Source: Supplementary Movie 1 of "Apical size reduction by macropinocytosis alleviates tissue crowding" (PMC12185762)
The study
The authors use the surface epithelium of developing Xenopus embryos to ask how an epithelium copes with crowding and compression. They film live embryos and, in other experiments, alter proliferation, membrane tension, mechanosensory channels or external pressure.

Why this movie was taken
It is part of the basic description of the epidermis in live, anaesthetised embryos, with no drug or external compression mentioned for this movie. The embryo carries a tubulin-promoter (tuba1a) transgene that puts membrane-bound RFP in multiciliated cells (red) and was injected with mRNA for Lifeact, a fluorescent reporter of filamentous actin, seen throughout the epidermis (cyan). Single panel, surface view, confocal microscopy; one frame every 2 min, with a printed clock running from 0 to 40 min. The exact stage is not given for this movie (the text speaks of late embryos, stage 34 onwards). No scale bar is visible. Cells not labelled red are not further identified in the frames.

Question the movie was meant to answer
What does actin do at the surface of the epidermis over time, and in which cells?

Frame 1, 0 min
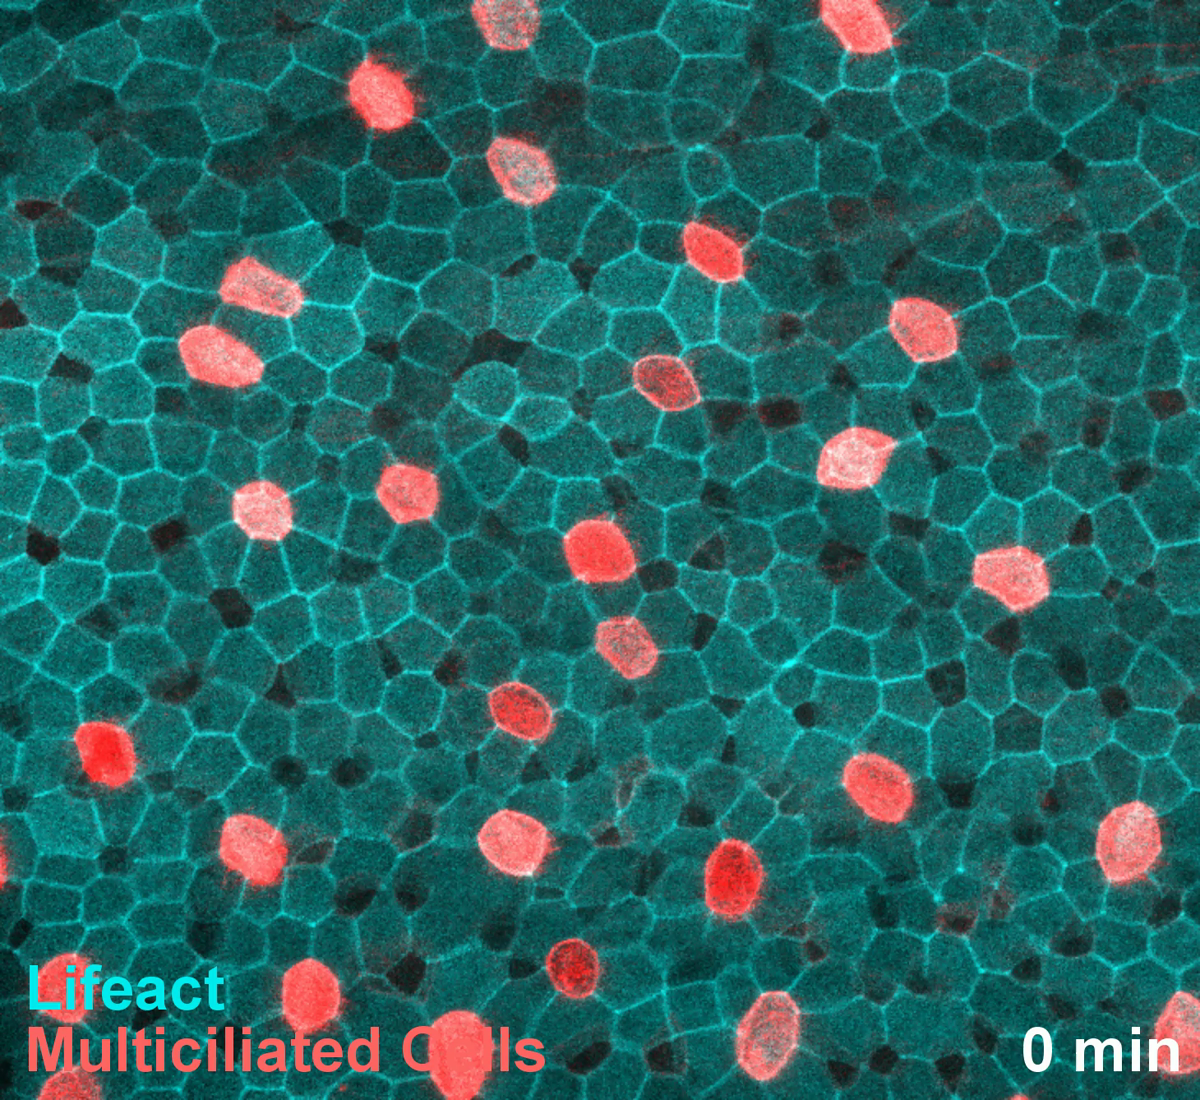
The larval *Xenopus* epidermis is a mucociliary sheet whose outer cells share belts of actin and myosin at their junctions, keeping the barrier sealed while carrying tension. In other work, this skin contains mucus-secreting goblet cells, multiciliated cells that drive fluid flow, ionocytes and small secretory cells. Here the tuba1a reporter identifies only the multiciliated cells. They lie scattered and mostly separated from one another, as expected for cells that intercalate from the inner layer with regular spacing. Their Lifeact signal varies, and in several it fills the apical surface, consistent with the dense actin meshwork known to anchor basal bodies.

The large polygonal cells between them are probably goblet cells. Lifeact outlines their junctions sharply, with a weaker haze across their apices that may include unbound reporter. Small, often angular cells wedged at their corners are nearly dark; they could be ionocytes or small secretory cells, with little apical actin or little reporter.

At time zero the sheet is continuous, with no visible gap, and its cells differ widely in apical area. A few have rounded outlines, and one junction carries a bright actin spot. A single frame cannot show whether actin is steady or pulsing, or whether any cell is shrinking; the next 40 minutes test that.

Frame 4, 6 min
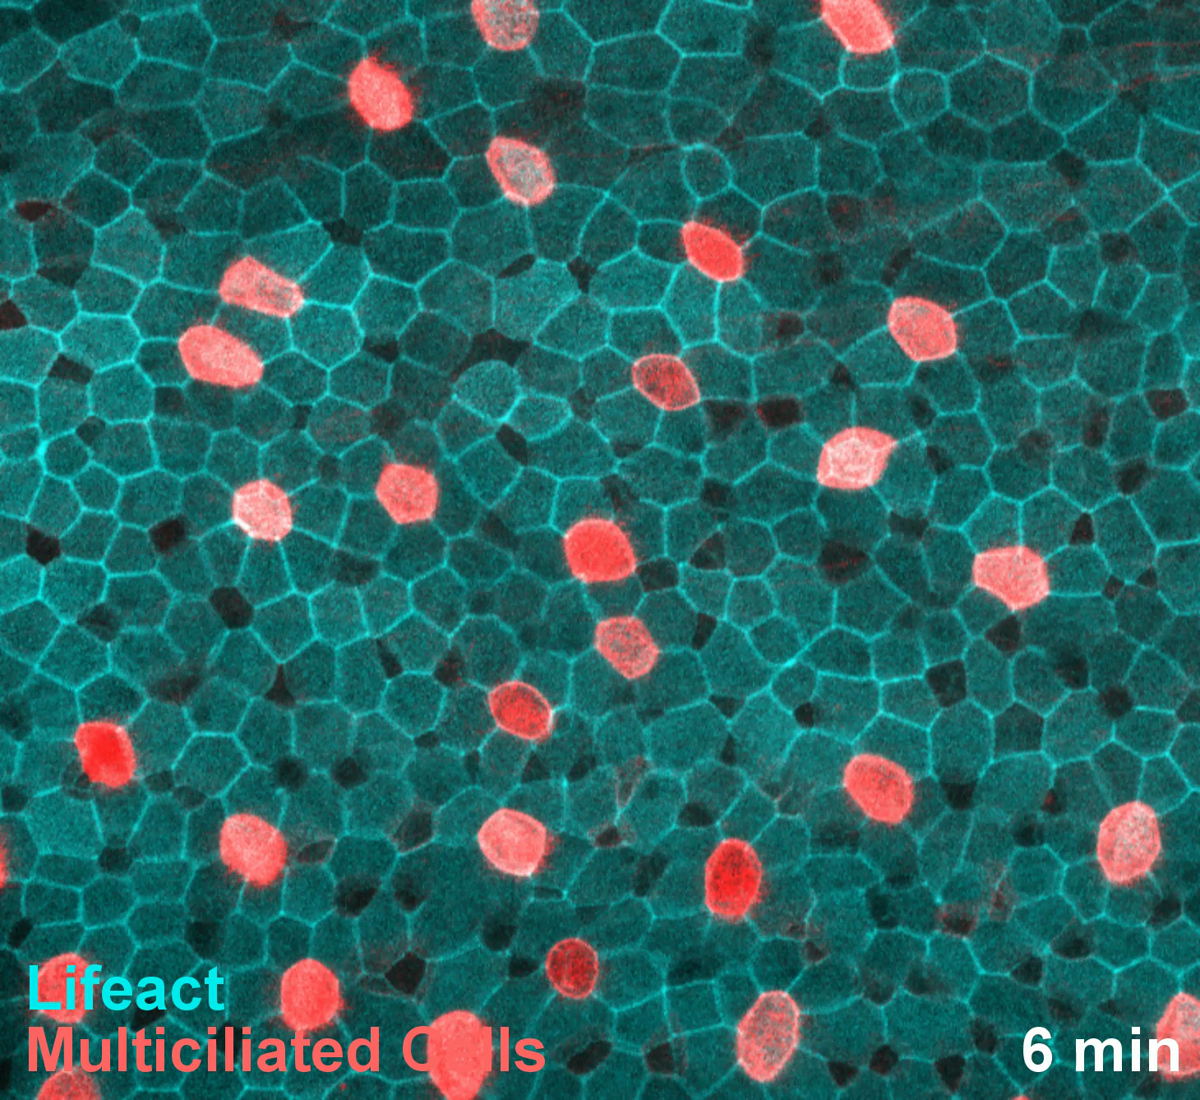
Actin at the surface behaves locally rather than across the sheet: a few cell-cell contacts build up F-actin while most of their neighbours hold steady. Where two small rounded, unlabelled cells meet, Lifeact is ordinary at first, strengthens by 4 min and concentrates into a bright spot by 6 min. The cells keep roughly their size, so no constriction or extrusion is visible yet. The junctional spot present at the start fades only slightly, so such accumulations can last for at least several minutes.

In other work on the *Xenopus* gastrula, brief local Rho activation and actin assembly repair leaking tight junctions (PMC8305272). The new spot may be one of these, a contractile pulse, or actin left at the contact between recently divided sisters, which their rounded outlines would suit.

The multiciliated cells keep their positions, shapes and apical actin, as expected of a mesh holding basal bodies. Yet by 6 min Lifeact has thickened on short stretches of the borders of two of them, so their contacts with unlabelled neighbours are not all quiet. The nearly dark cells persist, and the sheet is not visibly rearranging.

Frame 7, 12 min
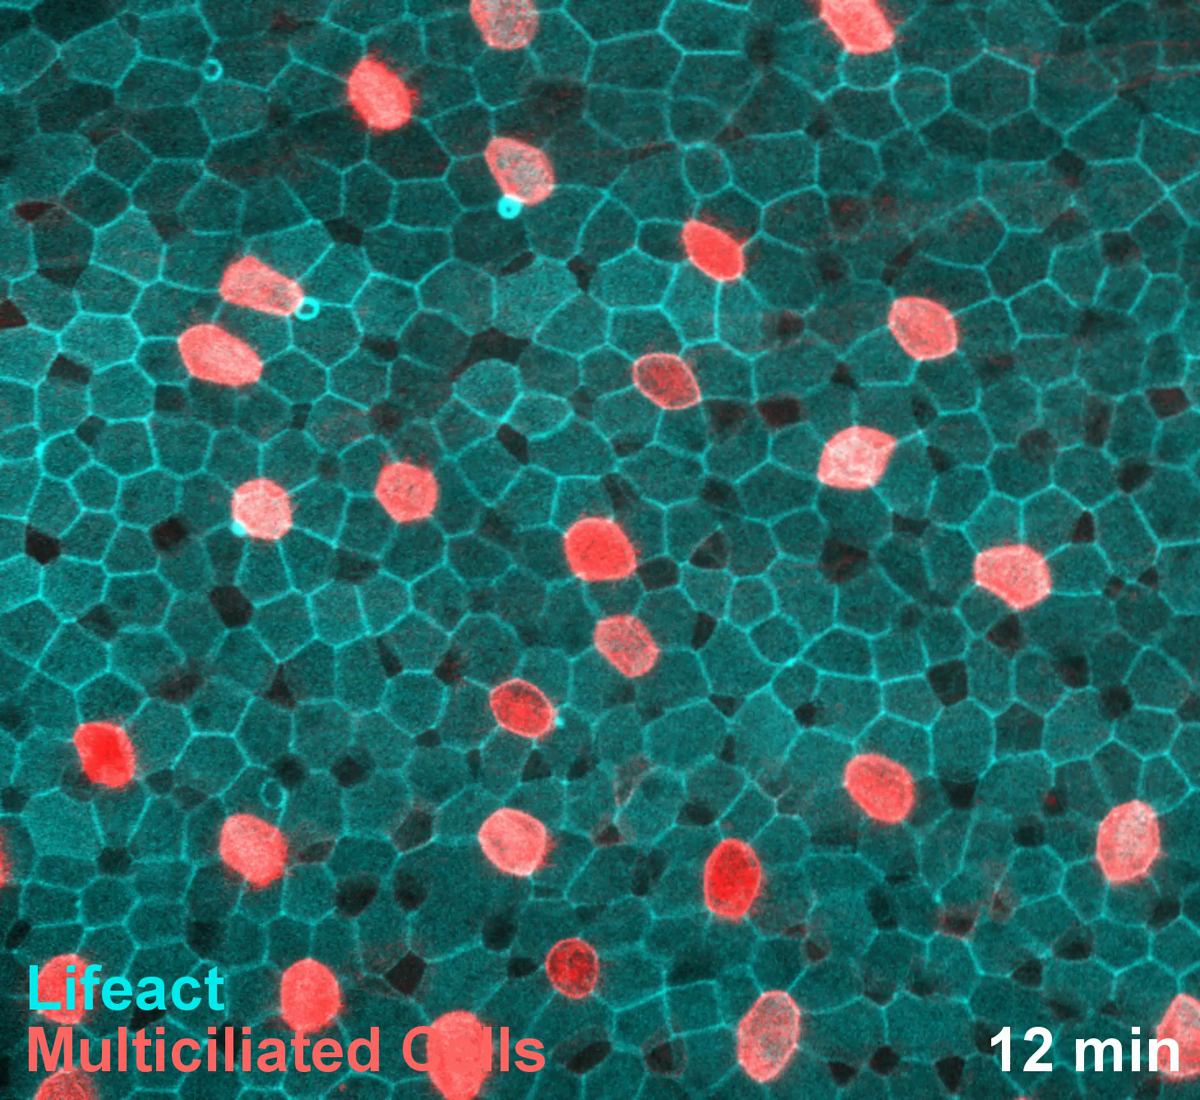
Small actin rings now open at the surface and close within minutes, most strikingly beside multiciliated cells. Next to four of these, Lifeact forms rings on the neighbour's side of the shared border, outside the RFP membrane. They therefore probably belong to the unlabelled neighbours, likely goblet cells. Where the sequence is clearest, actin thickens along the border at 6 min, bows into an open ring by 8 min, then narrows to a dot by 12 min; another ring has closed by 10 min and is fading at 12. All four open at 8 to 10 min, although their cells are far apart. Two further rings at 12 min do not touch a multiciliated cell.

This resembles macropinocytosis: an actin-rimmed cup closes and takes in apical membrane and fluid. A purse-string sealing a small wound, or actin around a secreting granule, could look similar, but the cells stay intact with no gap.

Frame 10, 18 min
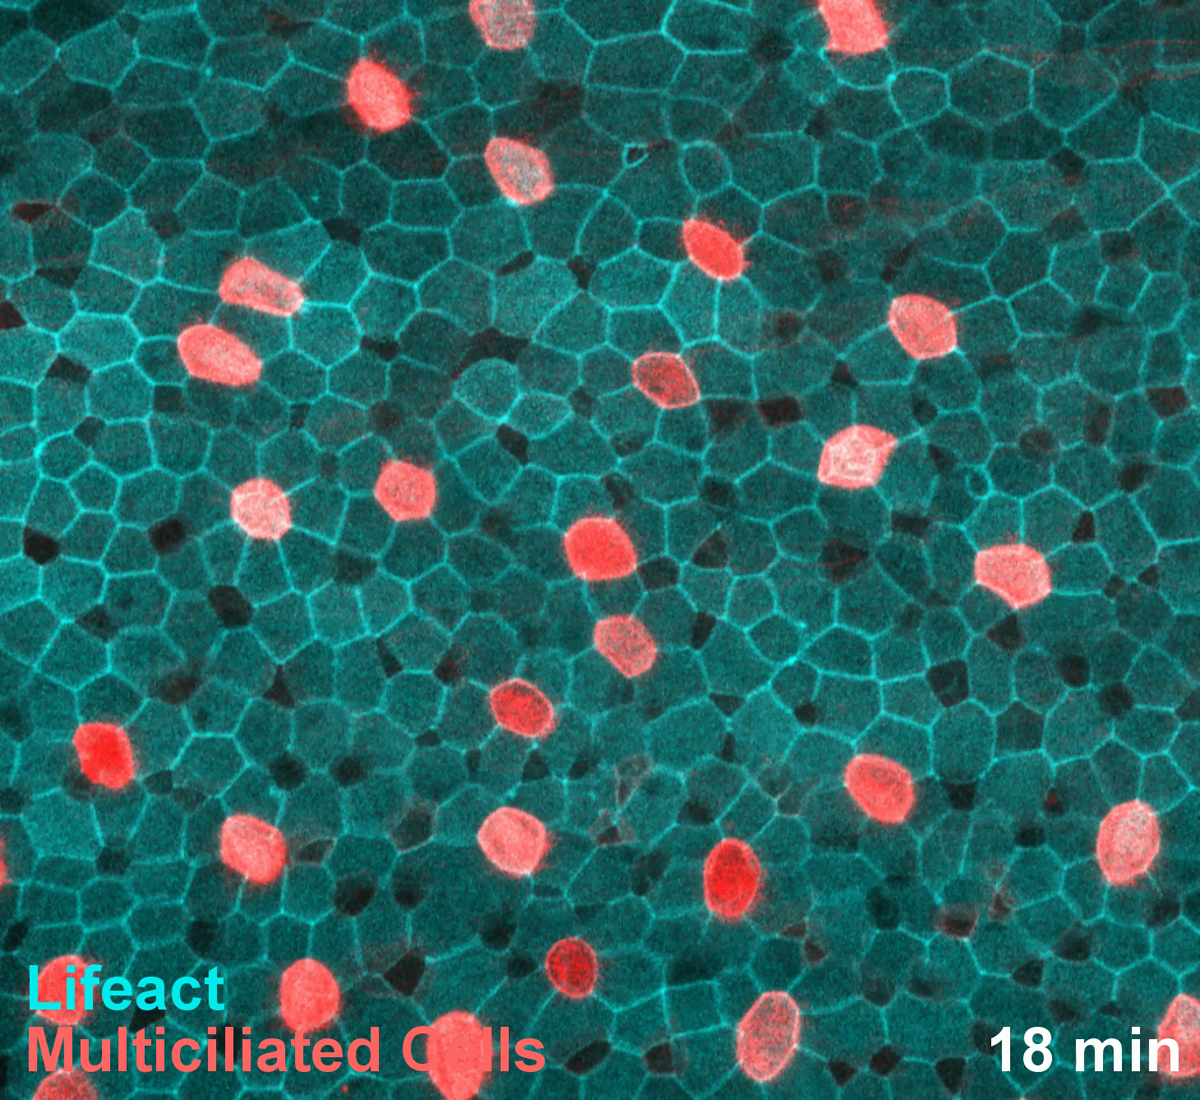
The unlabelled epidermis now does two different things with actin: it finishes its first set of cups, and one of its cells begins to divide. Every ring open at 12 min has closed by 18, and none reopens, so each is a single-use cup rather than a pulsing structure. Beside two multiciliated cells Lifeact is a filled spot by 14 min and faint by 16-18; away from them one ring fills by 14 and the other by 16.

Lifeact brightens as the ring shrinks, consistent with actin squeezing the cup shut before disassembling. In another embryo of the same study, a myosin II reporter surrounds such a ring and stays after its Lifeact fades, so contraction probably helps. Intact neighbours weaken the extrusion and wound readings.

Next to a multiciliated cell, a large unlabelled cell rounds up at 14 min, then indents from both sides at 16 and 18 as Lifeact gathers at the waist: a cleavage furrow, so the surface layer adds cells by division.

A junction thickens at 16 min and carries a thin new ring by 18, away from multiciliated cells. Elsewhere, actin lines one end of a narrow Lifeact-poor cell from 14 min and begins to close around it.

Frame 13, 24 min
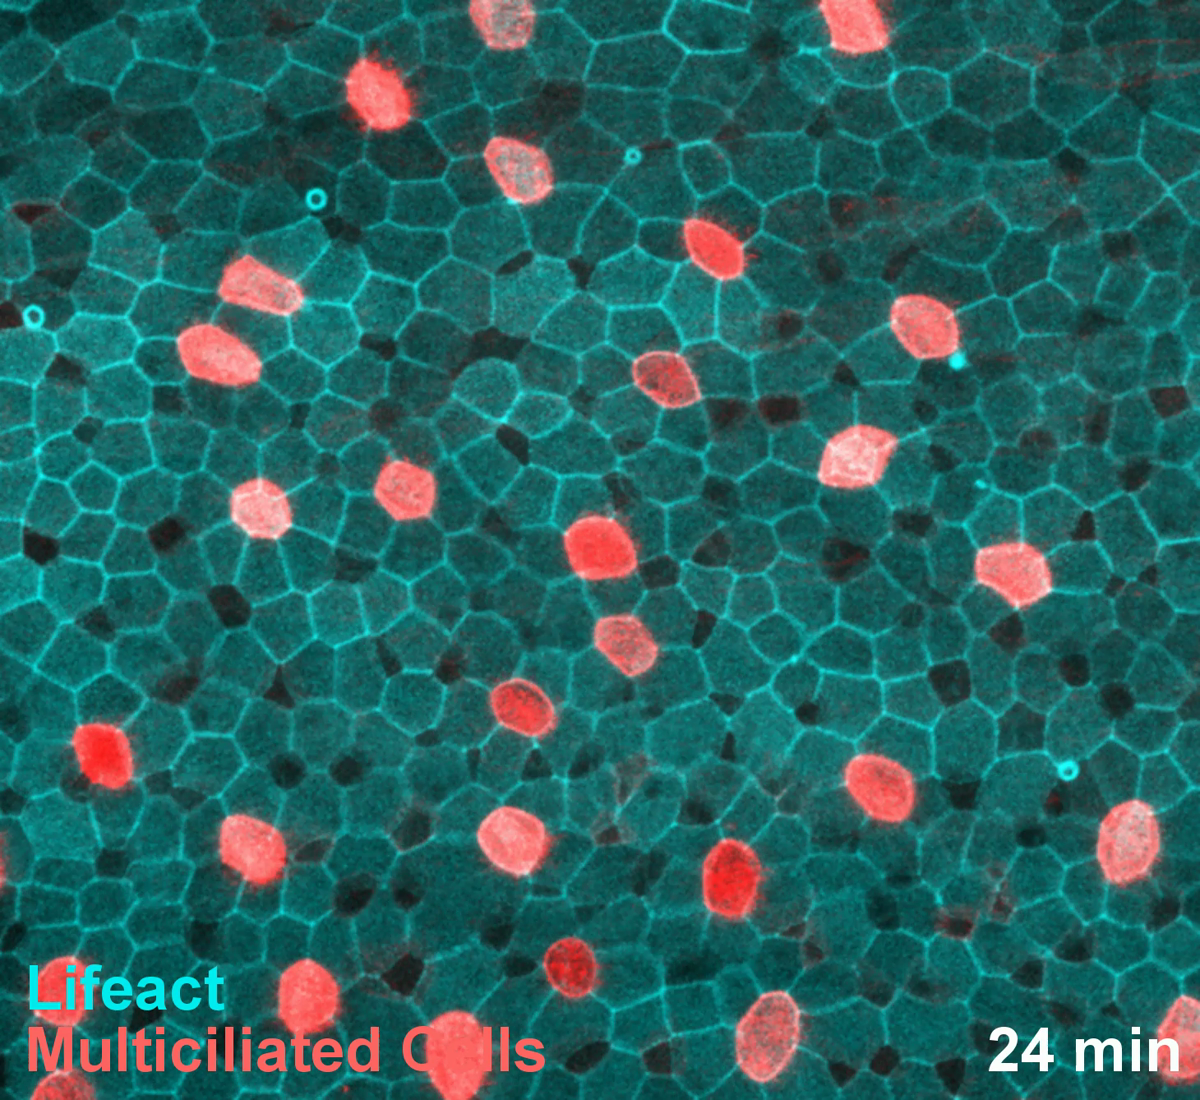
The unlabelled cells make a second burst of actin cups: four rings are first seen open at 22 min, in cells scattered across the sheet. Three begin at junctions, where Lifeact thickens at 18-20 min before bowing out, one of them beside a multiciliated cell. The fourth opens within an apex, away from any border, so a junction is a common starting place but not a requirement. The burst may reflect a shared change in tension or signalling, or chance, since there are few events.

Pace varies. The ring beside the multiciliated cell is a filled spot by 24 min, while the other three are still tightening. The ring seen at 18 narrows by 20, fills at 22 and is nearly gone at 24. The actin around one end of the narrow Lifeact-poor cell closes more slowly, reaching a tiny ring by 24, and the dark apex shortens at that end.

The dividing cell's waist closes between 20 and 22 min, leaving two daughters with a dense actin band between them. One older junctional spot persists without opening, so actin enrichment alone does not mark a cup. No multiciliated apex forms a ring, and the sheet stays intact.

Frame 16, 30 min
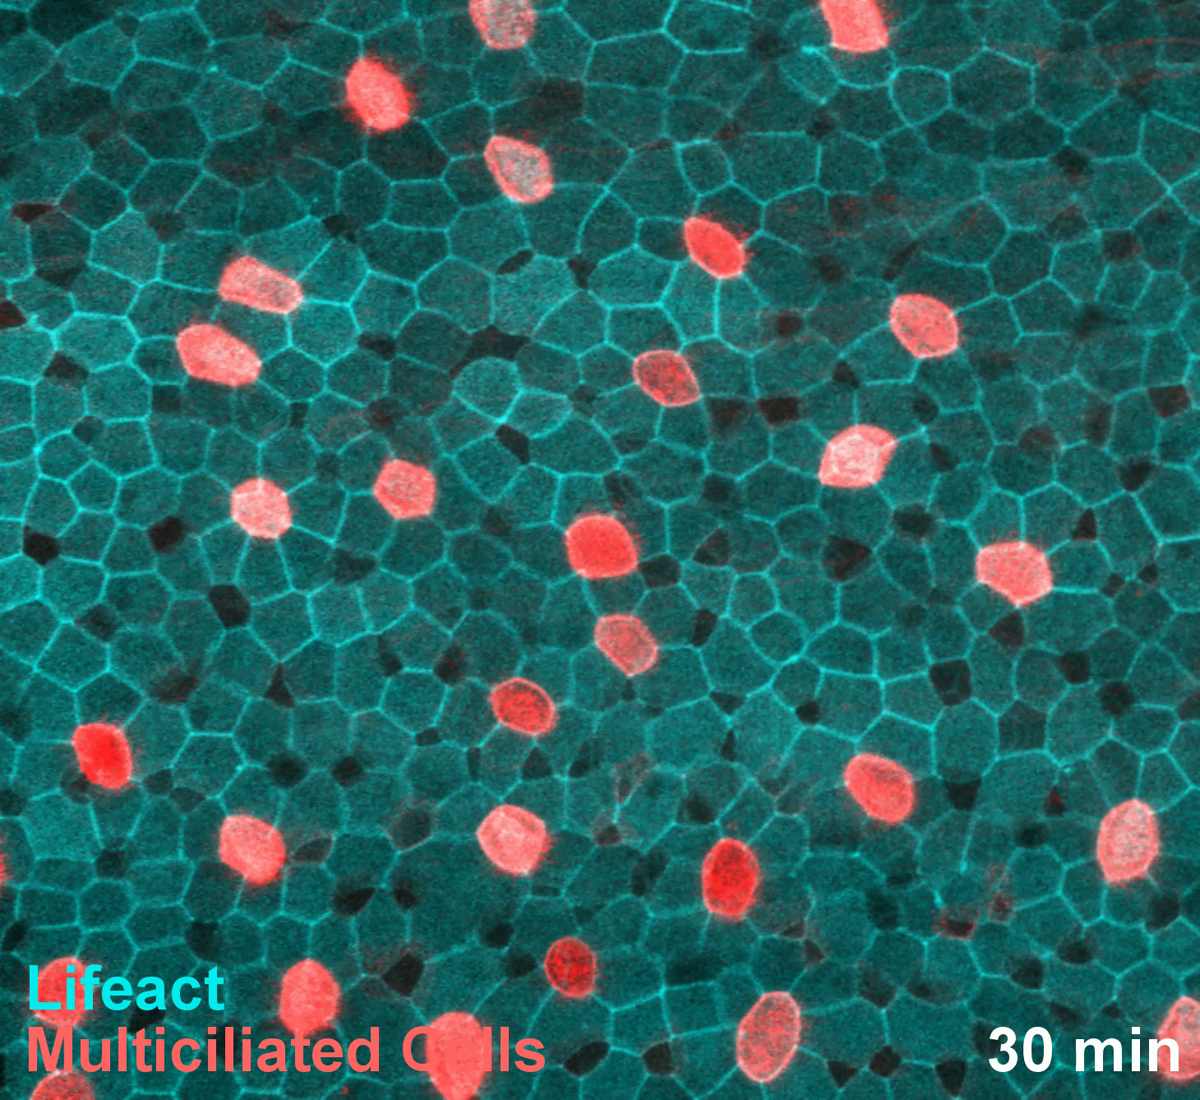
The unlabelled cells finish their second set of actin cups, then pause. The three larger rings left at 24 min all collapse to filled Lifeact spots by 26, shrink to faint specks by 28 and are essentially gone at 30, with only a trace at one site. They close nearly in step because they opened together; this fits a shared trigger, but so few events cannot establish one. No clear new ring opens in these six minutes.

Closure and most of the fading take about 4 min, so the actin is probably severed and depolymerised soon after the cup seals, freeing it for reuse. The slow ring around one end of the Lifeact-poor cell shrinks to a dot by 26 and is gone by 28. That end of the dark apex has closed, its neighbours now meet at the site, and the rest of the cell stays at the surface, so the cell has shortened its apex rather than left.

The two daughters of the division keep a bright actin contact, which condenses toward a spot as they settle into the sheet. Steady spots elsewhere could therefore mark earlier divisions. Multiciliated cells keep their apical actin.

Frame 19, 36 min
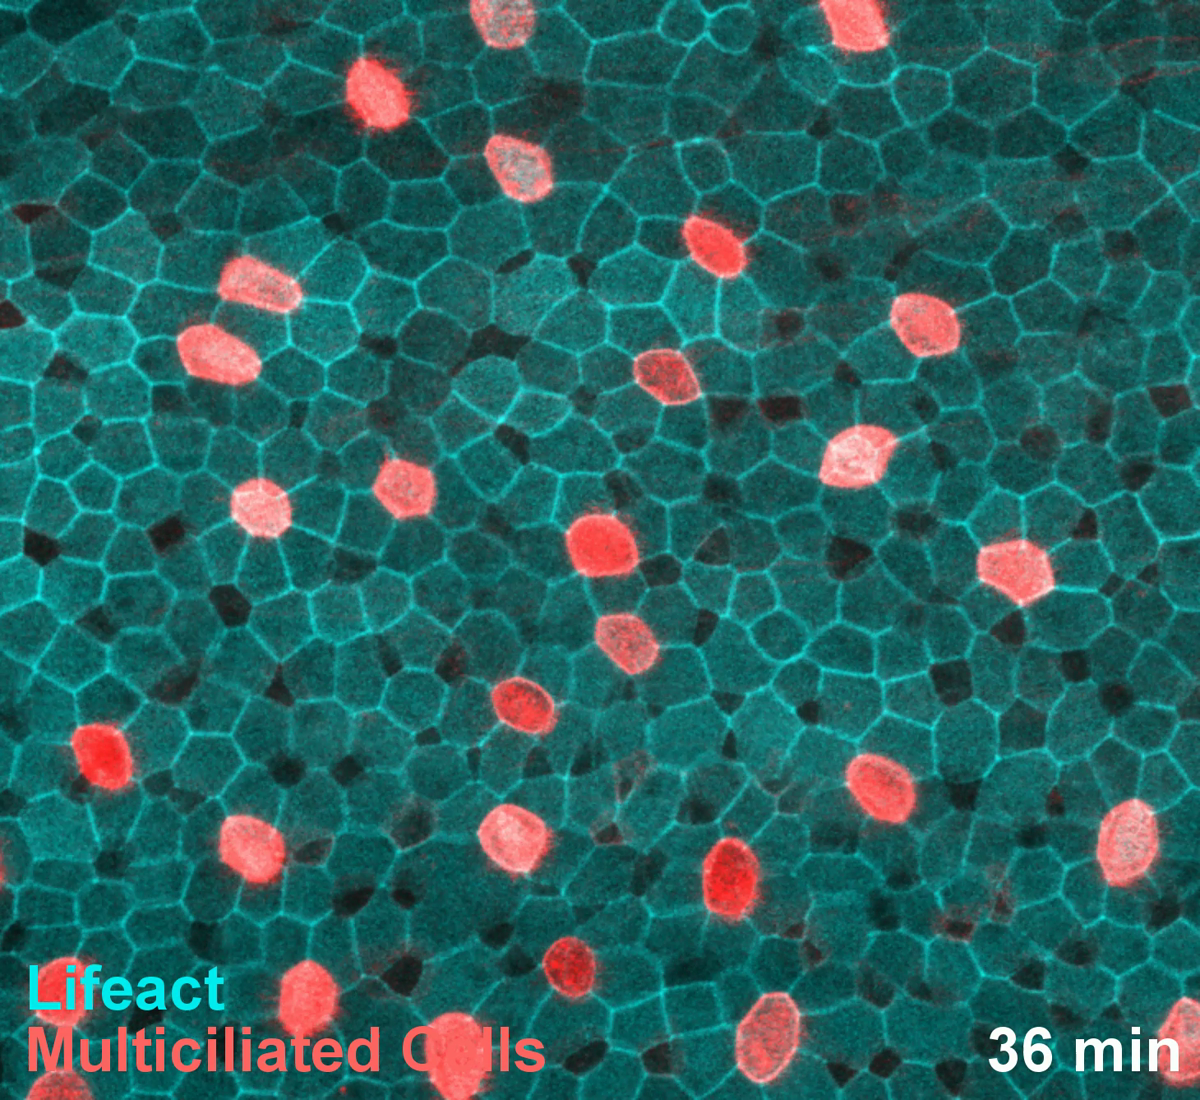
An unlabelled cell divides while cup-making stays paused, so actin at the surface now serves cytokinesis. The cell is still a single elongated outline at 30 min. Lifeact thickens on one border at 32, both sides indent by 34, and by 36 the waist has narrowed to less than half its width at 32, with two rounded halves forming. This is what an actomyosin cleavage furrow does. It differs from a cup, which draws a small ring across part of an apex and leaves the cell outline intact. The earlier pair of daughters keeps its bright shared contact.

I see no clear new actin cup open, close or fade between 30 and 36 min; the last to form opened at 22. Initiation is therefore irregular, perhaps depending on local membrane tension or Rho-family signalling, though this movie measures neither. In this small field, a chance gap could look the same. The sites where cups closed have not reopened, and their junctions stay sharp and continuous, which fits local retrieval of apical membrane.

The multiciliated cells keep their apical actin. Their RFP membrane ends in a fine, shifting fringe, probably cilia, so their surface can be active while the underlying actin mesh stays stable.

